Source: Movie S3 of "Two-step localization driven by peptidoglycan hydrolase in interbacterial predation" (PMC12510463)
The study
The authors pair the predatory bacterium Lysobacter enzymogenes, which has no flagella and moves with type IV pili, with prey bacteria, mainly Staphylococcus aureus, and study how the predator finds and kills prey.

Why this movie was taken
It is one of the single-cell tracking recordings. Holographic optical tweezers (laser traps) hold one L. enzymogenes cell and one S. aureus cell a set distance apart, away from other cells; trapping is then cancelled and both are followed in a fixed field of view. The paper says L. enzymogenes cells are rod-shaped and S. aureus cells spherical. The image is a single greyscale panel with no fluorescent marker mentioned and dark bars at the sides. No labels, clock or scale bar are visible in the frames supplied. Predator strain (wild type or mutant), starting distance, frame interval and moment of release are not stated for this file. Other objects in the field are not identified.

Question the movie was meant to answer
Once the trap is off, how do the two cells move, and how does the distance between them change over time?

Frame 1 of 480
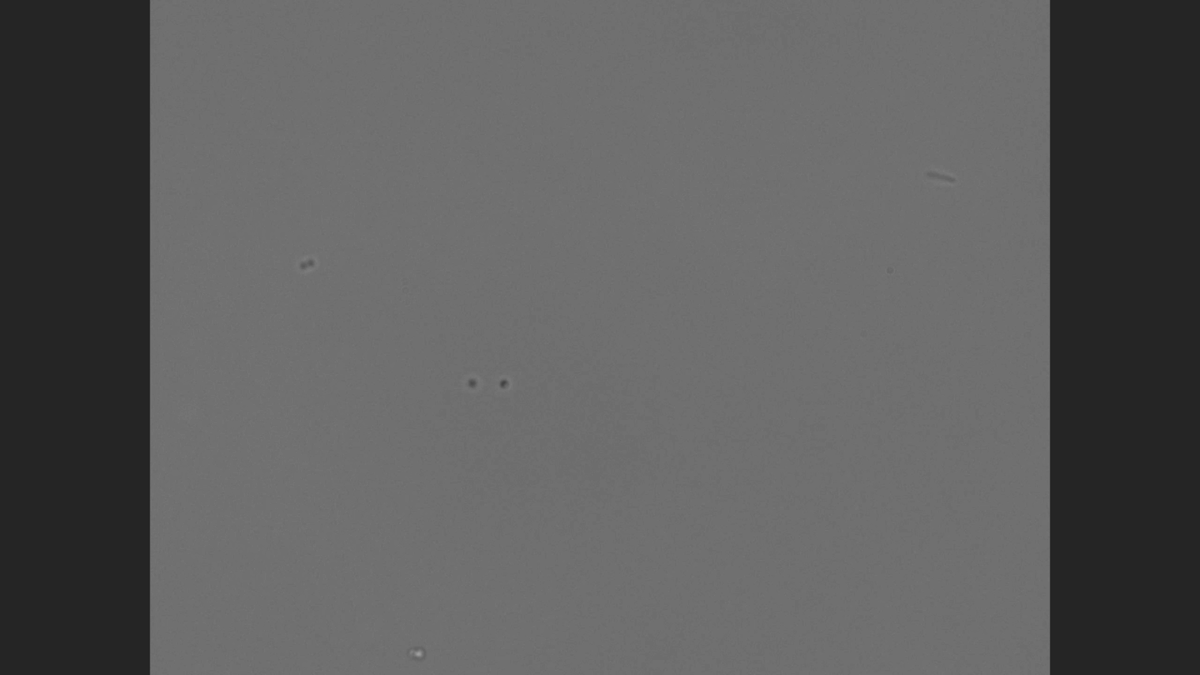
Predator and prey seem to be paired here and still held apart: two compact cells sit side by side a few cell diameters apart, isolated from everything else in the field. One should be *Lysobacter enzymogenes* and the other *Staphylococcus aureus*, yet both look round. A rod caught in a laser trap usually turns its long axis along the beam, so the predator is probably standing on end; I can't yet say which cell it is, and a single frame can't show whether the trap is still on.

Neither species has flagella. *S. aureus* should move only by Brownian jostling and fluid flow. *L. enzymogenes* can pull itself along with type IV pili, which in other bacteria extend, grip a surface and retract, giving slow, jerky travel that needs something to hold. *Lysobacter* is known to kill with secreted lytic enzymes and antibiotics, and in some cases by contact-dependent weapons, so proximity should matter.

The release tests whether the predator closes the gap by directed movement, or whether the two merely diffuse or drift. The distant rod and doublet, perhaps a stray *Lysobacter* and a dividing coccus, can serve as drift references. So far there is no contact and no visible damage to either cell.

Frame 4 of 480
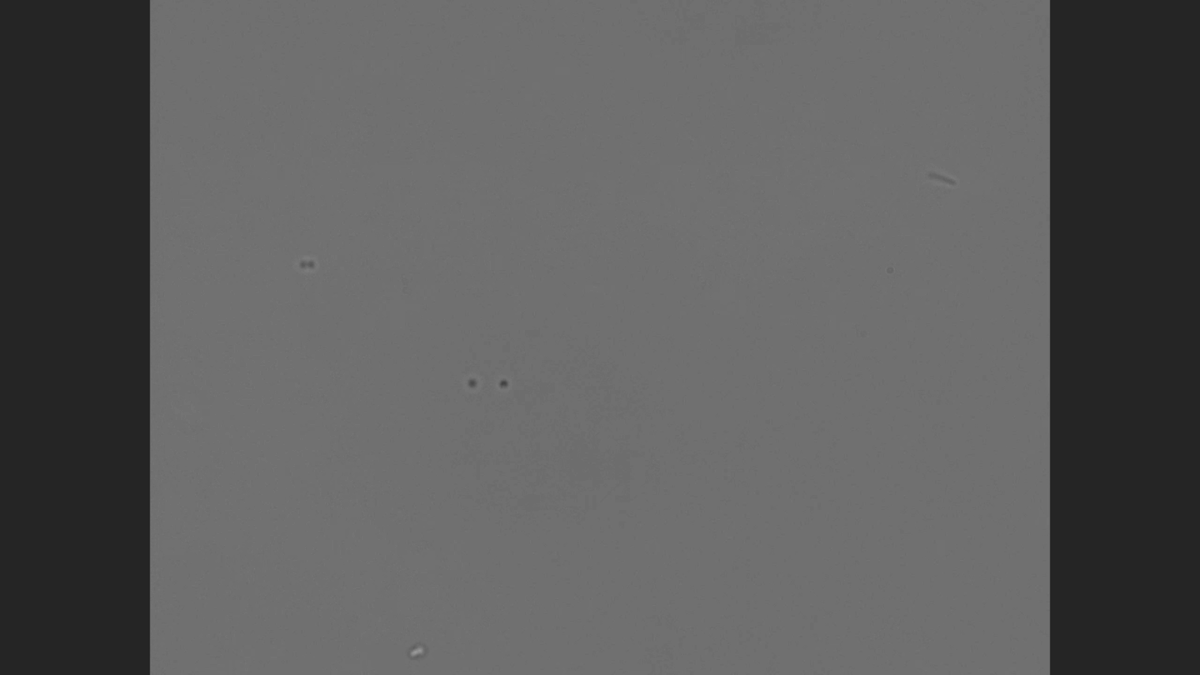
The pair is still pinned, most likely by the traps: neither cell has shifted and the gap between them is the same, while the free cells around them are being turned by thermal motion. The doublet has swung from tilted to nearly level, and the distant rod has rotated by a few degrees. The bright cell well below the pair, lopsided at first, now shows two joined ends of similar brightness, so it is either a short rod or a second coccus doublet levelling out. All of this appears in the last step; before it the cells look unchanged, so this may be only one real time step.

The neighbours turn almost in place, so there is no sign of bulk flow that could carry the pair. A stationary pair over so short an interval could also mean cells stuck to the glass, or too little time to diffuse. The predator's identity remains unresolved, since both trapped cells still look round, and nothing yet bears on pilus-driven approach.

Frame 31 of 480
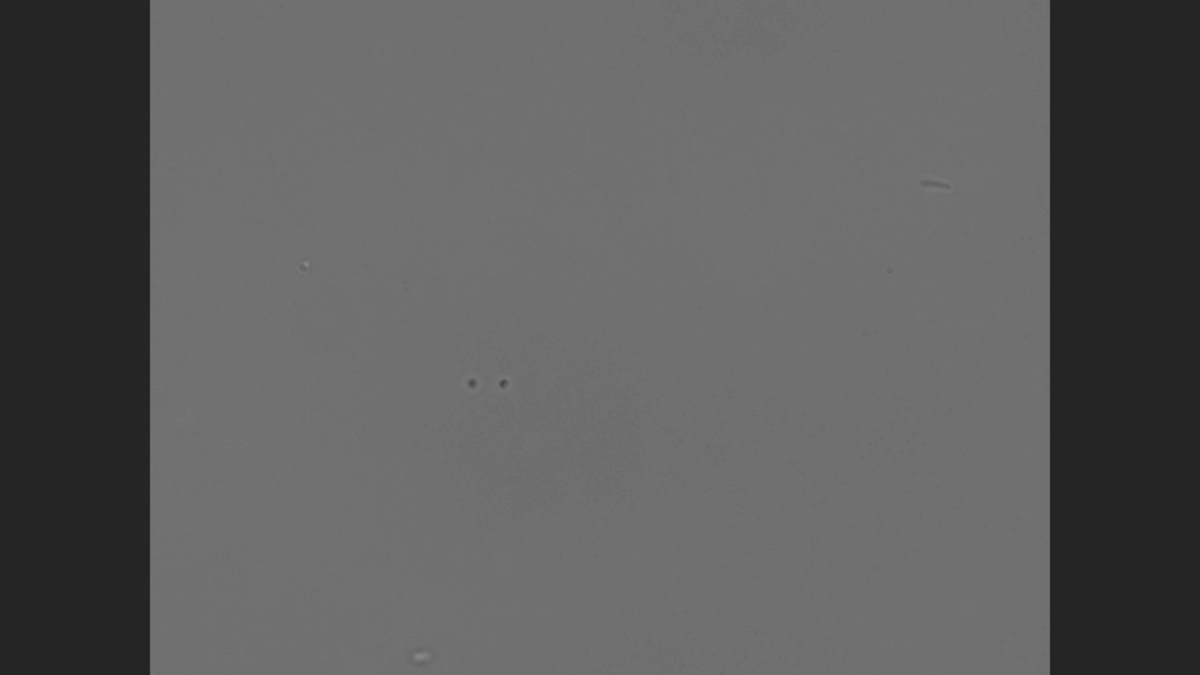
The traps are probably still holding both cells: over this longer stretch neither shifts and their gap stays constant, while free cells wander and tumble. The doublet swings from level to roughly upright and then fades as it changes height or tips toward the viewer. The distant rod turns and moves rather more than a cell width. The cell below the pair resolves into two equal lobes around frames 7–16 before it blurs, so it is probably a second coccus pair. It and the rod share one component of their motion while the doublet takes almost no part, so Brownian motion with at most a weak current fits best. Too little time to diffuse is now a weaker explanation for the still pair, although adhesion to the glass remains possible.

The two held cells also differ. One keeps a symmetric, round outline, as a coccus should. Its partner has a lopsided, fluctuating edge, which could be an upright rod rocking in its trap. That makes the partner a tentative candidate for *Lysobacter*, but slight defocus or a dividing coccus could look similar. There is still no approach that would suggest pilus-driven movement.

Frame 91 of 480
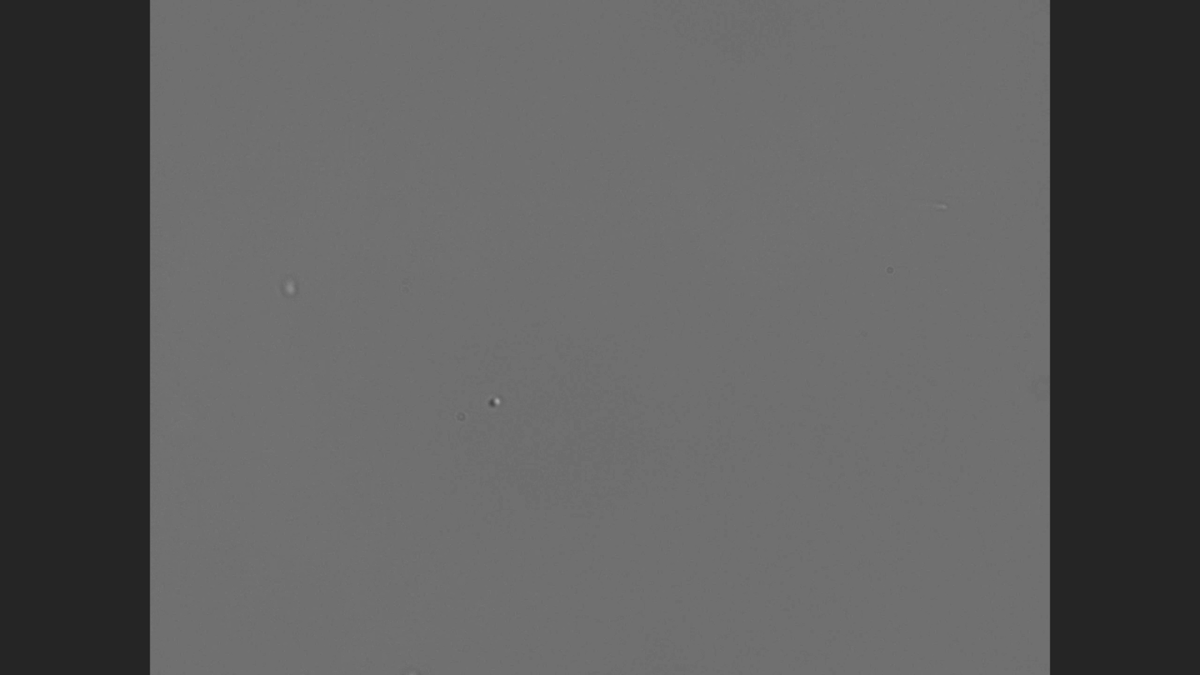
The traps have probably let go at about frame 49, when the rounder cell, the probable *S. aureus*, first shifts; its partner follows by frames 52–55, which also argues against firm adhesion to the glass. The first change is a shortening of the gap by about a seventh by frames 55–58, mostly because the rounder cell moves toward its partner. It does not last: the gap recovers by about frame 64 and then widens. A pilus tether that slipped could do this, but so could diffusion.

Most of the motion is not predation. The free doublet, the distant rod and the cell below the pair, which reaches the edge of the field, shift in the same general direction as the partners, so a current, or possibly stage drift, is now carrying the cells.

The rounder cell travels further than its partner and goes from dark through a faint ring to bright-centred around frame 82, then back to a faint ring. It is therefore changing height, its true separation is uncertain, and its fading fits a passage through focus rather than lysis. Its partner now has distinct dark and bright halves, consistent with a *Lysobacter* rod tilting over once freed, although a coccus doublet could look the same. No sustained pilus-driven approach or prey damage is evident.

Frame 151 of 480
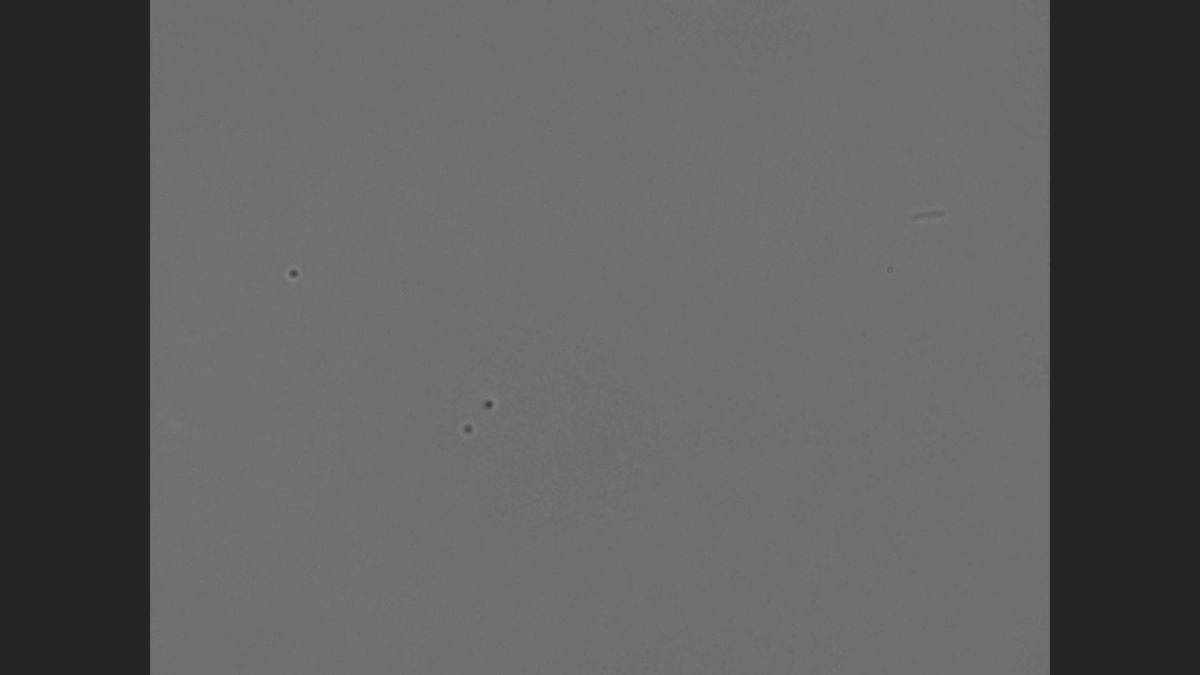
Brownian motion still seems to govern the released pair, with no sustained approach. The gap narrows until about frame 121, widens by 141 and ends about a tenth shorter than at frame 91. Much of this change comes from the rounder cell, the probable *S. aureus*, which swings to a new bearing beside its partner and then partly backtracks. That is not what a pilus-pulling *Lysobacter* closing on stationary prey should produce, although a weak bias could be hidden in so short a track. The shared drift I inferred earlier has not persisted: the doublet, the distant rod and the pair now move in different directions.

The rounder cell returns as a compact dark body from about frame 109, which argues against lysis having caused its faint ring. The free doublet is still bright at frame 121 and darkens only by 139, so the cells probably change height one by one and no single focus shift explains them all. Around frame 118 the partner loses its bright half and becomes a slightly oval spot, much shorter than the now well-resolved free rod, which weakens my tilting-rod reading; an upright rod or coccus doublet both remain possible. They have not touched.

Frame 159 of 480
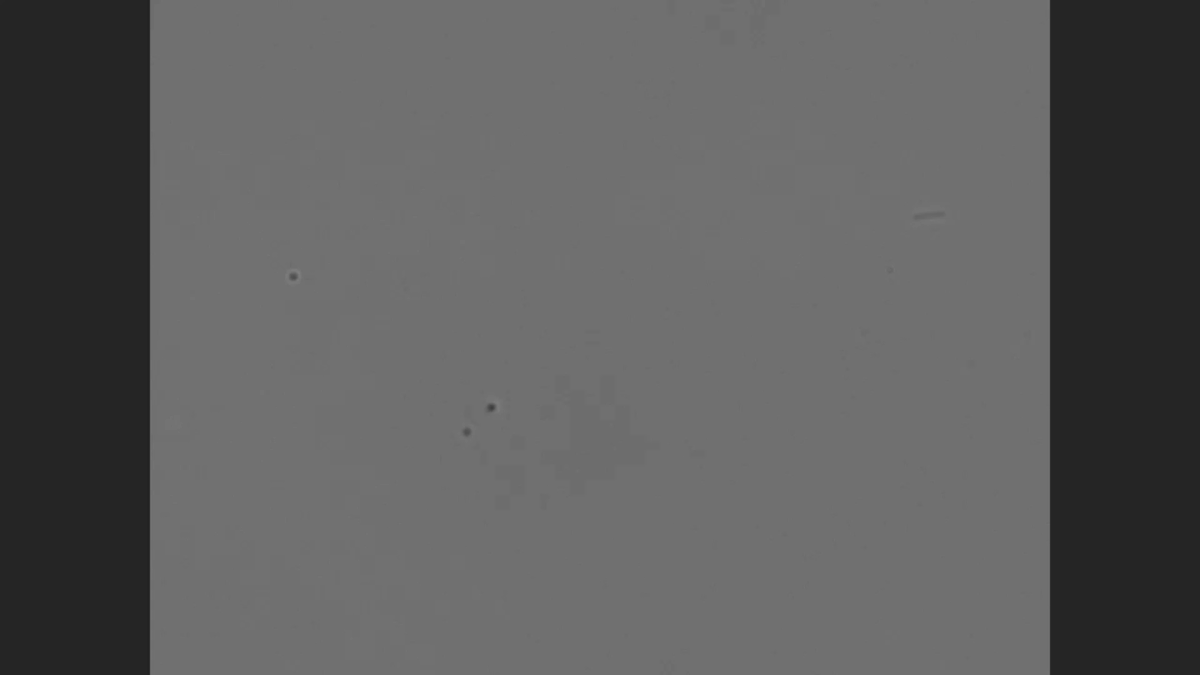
The pair still looks governed by Brownian motion, and *Lysobacter* makes no visible approach. The gap widens by just under a tenth, mostly before frame 158, because the two cells move slightly apart sideways, each by a fraction of a cell width. So small a change fits random diffusion, and it also gives no sign that pili have attached to the prey and are reeling it in. In other bacteria a type IV pilus must grip something before retraction can move the cell, so a predator suspended in liquid may have nothing to pull on.

Both partners and the free cell that earlier looked like a doublet also shift slightly in the same direction, while the distant rod barely moves. Stage drift is therefore unlikely; weak local flow or coincidence could explain it, and the rod may sit closer to the glass. Both partners stay compact and dark, with no sign of lysis, and neither outline settles which is the predator.

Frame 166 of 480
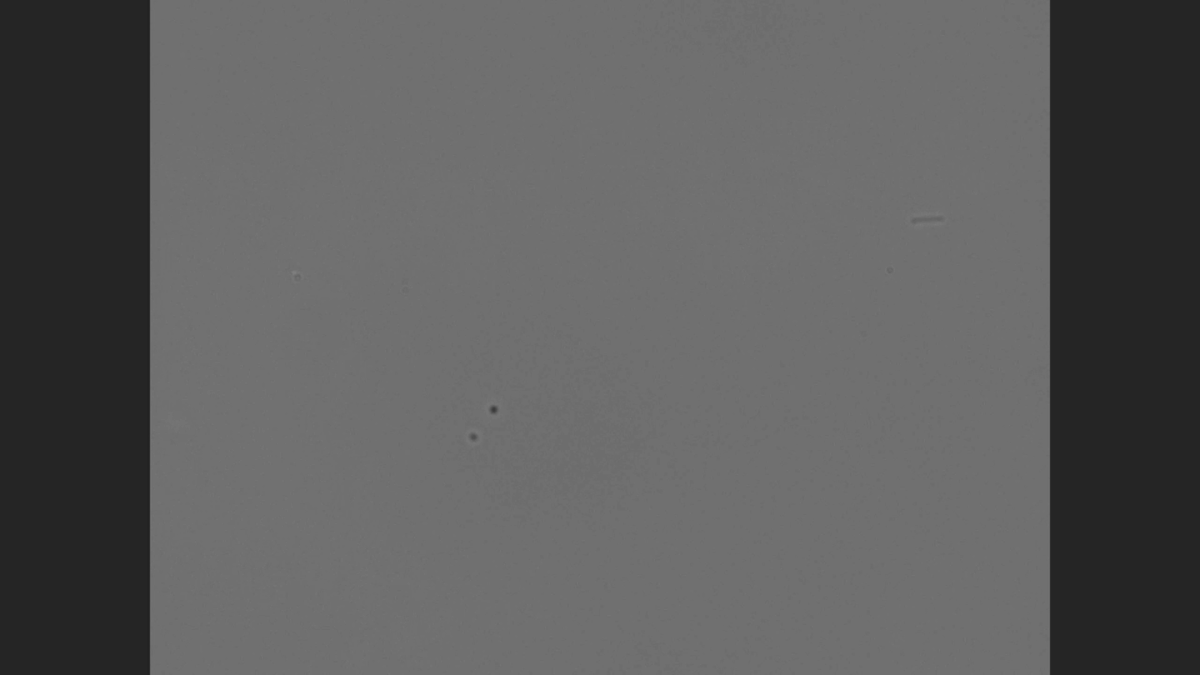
The released pair still behaves like two cells diffusing, and *Lysobacter* gains no lasting ground. Their gap shrinks by roughly a tenth by frame 163, then returns almost to its starting value. Most of the movement belongs to the fainter cell, probably the *S. aureus*, which shifts first toward its partner's side and then farther along it, turning the line between the two by about 10 degrees. A retracting pilus attached to the prey should shorten the gap along that line, so thermal motion explains this brief approach better, although a short-lived tether that slipped cannot be excluded.

The free cell beyond the pair shows two lobes again and then nearly vanishes, while the pair stays dark. That cell has therefore probably tumbled and changed height on its own, rather than the focus shifting, which supports the doublet reading. The darker partner's outline becomes rounder, so its identity remains open. Neither partner shows contact or lysis.

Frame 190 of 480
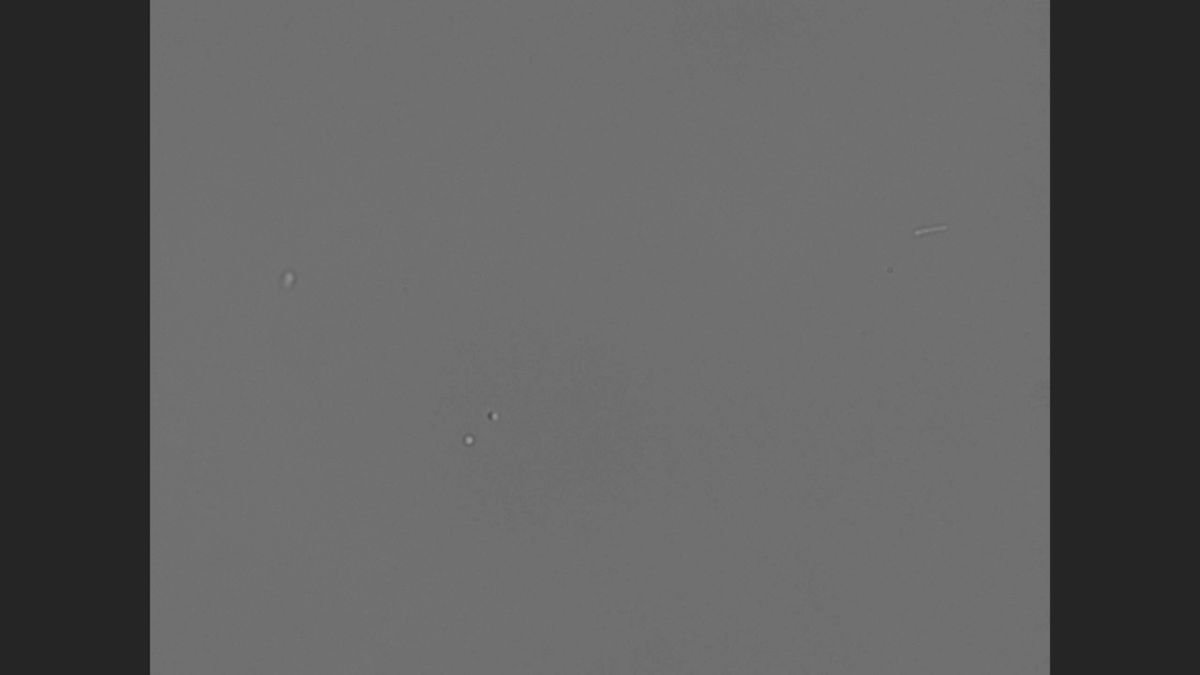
Thermal motion still dominates the pair, and *Lysobacter* makes no net headway toward its prey. The gap fluctuates by about a tenth in both directions, peaking near frame 178, and ends almost where it began, while the line between the cells turns by several degrees. A retracting pilus attached to the prey should shorten the gap progressively. A small shift in a common direction, also seen in the distant rod, probably reflects weak flow or drift.

The fainter partner passes from dark through nearly invisible to bright-centred, and the distant rod reverses contrast similarly. A shared focus change therefore explains this better than lysis of the prey.

The other partner instead develops distinct dark and bright halves, clearest at frame 190. Its two ends probably lie at different heights, which revives the tilted-rod reading of *Lysobacter*, although a coccus doublet remains possible. The two cells show no contact.

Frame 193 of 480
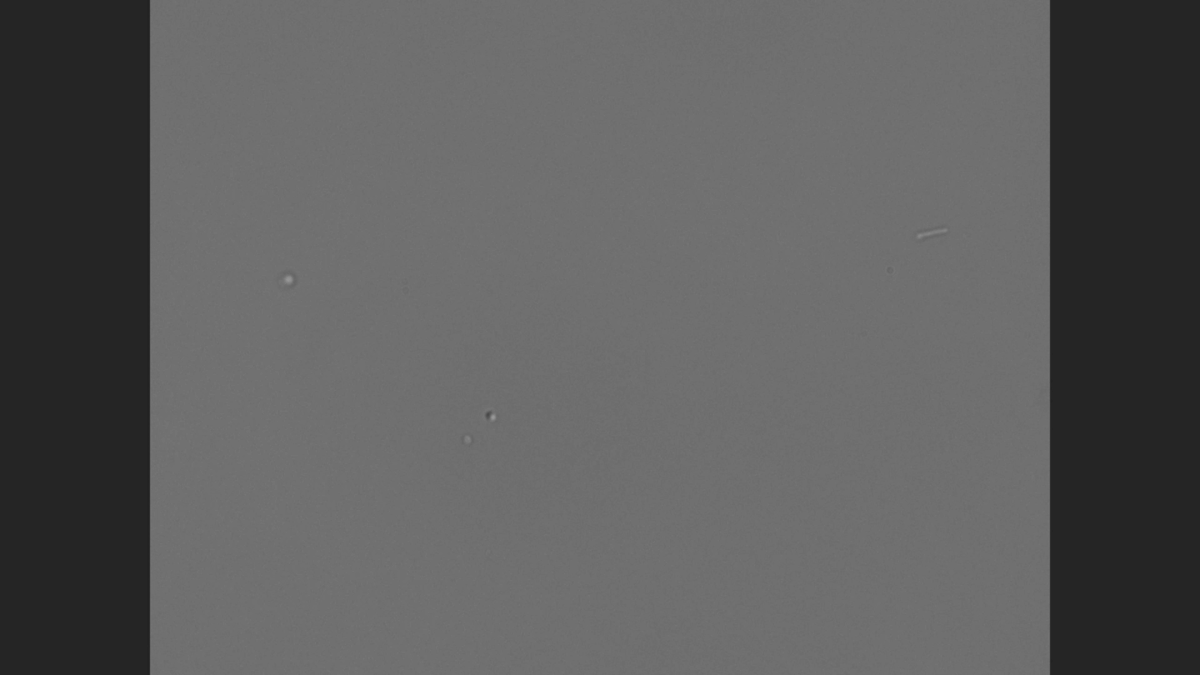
The pair is still being jostled by thermal motion, and *Lysobacter* gains no ground. The cells look unchanged until frame 193, so this is probably one real time step. In it both partners shift by only a small fraction of a cell width in roughly the same direction, leaving their gap essentially unchanged. The distant rod moves slightly a different way, so there is no clear shared drift.

The cells mainly change height and orientation. The fainter partner, the probable *S. aureus*, loses its bright centre and nearly disappears, while the rod and the free doublet stay bright. It has therefore probably moved vertically on its own, which makes the shared focus change I favoured at frame 190 an incomplete explanation; fading alone is no evidence of lysis. The other partner keeps its dark and bright halves, but their axis turns, as expected if a tilted *Lysobacter* rod or a coccus doublet is rotating in liquid. The free doublet likewise turns from elongated to round, probably tipping end-on.

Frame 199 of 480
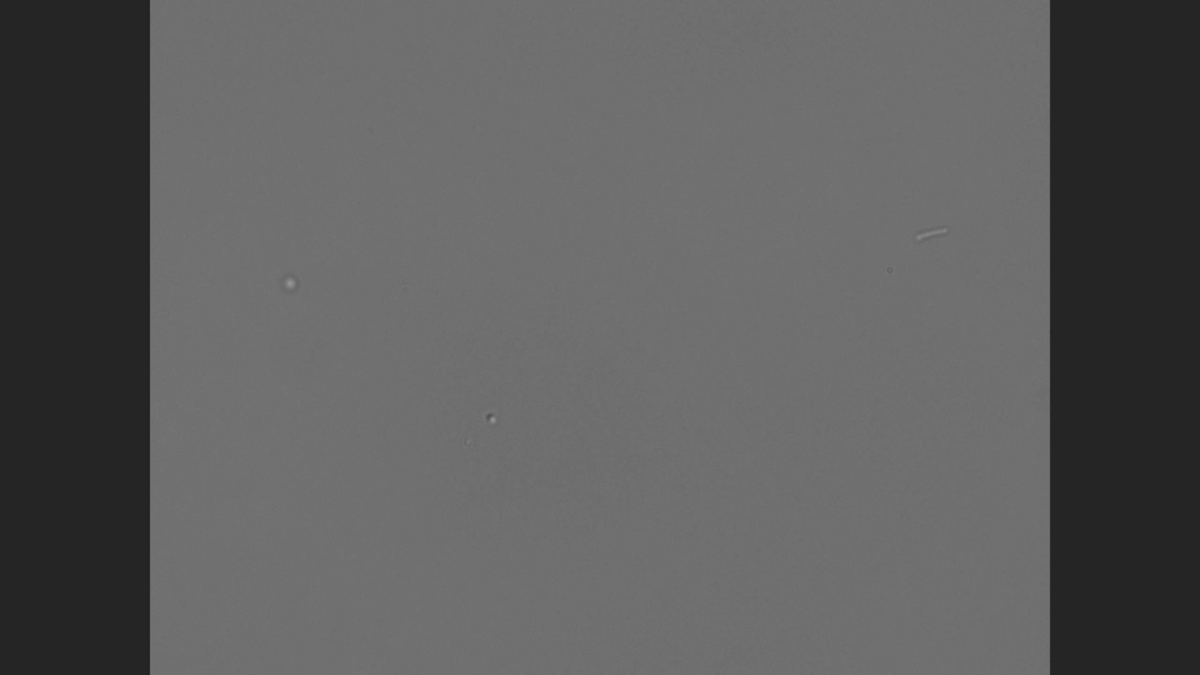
The pair is still diffusing, and nothing suggests that *Lysobacter* is reeling in its prey. The two-toned partner shifts by only a fraction of a cell width, and a faint trace of the other cell remains at nearly its old distance, so the gap is essentially unchanged as far as it can be measured.

The fainter cell, the probable *S. aureus*, almost vanishes by frame 196. An unstained cell has little contrast near exact focus, and this one passed through a similar faint stage when it went from dark to bright earlier, so a small vertical movement explains the loss better than lysis. If it has been lysed, it should not return as a compact body.

The two-toned partner keeps its dark and bright halves, so its tilt changes little and its identity stays unresolved. The free doublet drifts slightly and blurs while the distant rod hardly moves, so the cells are still not moving together as they would in a strong shared current.

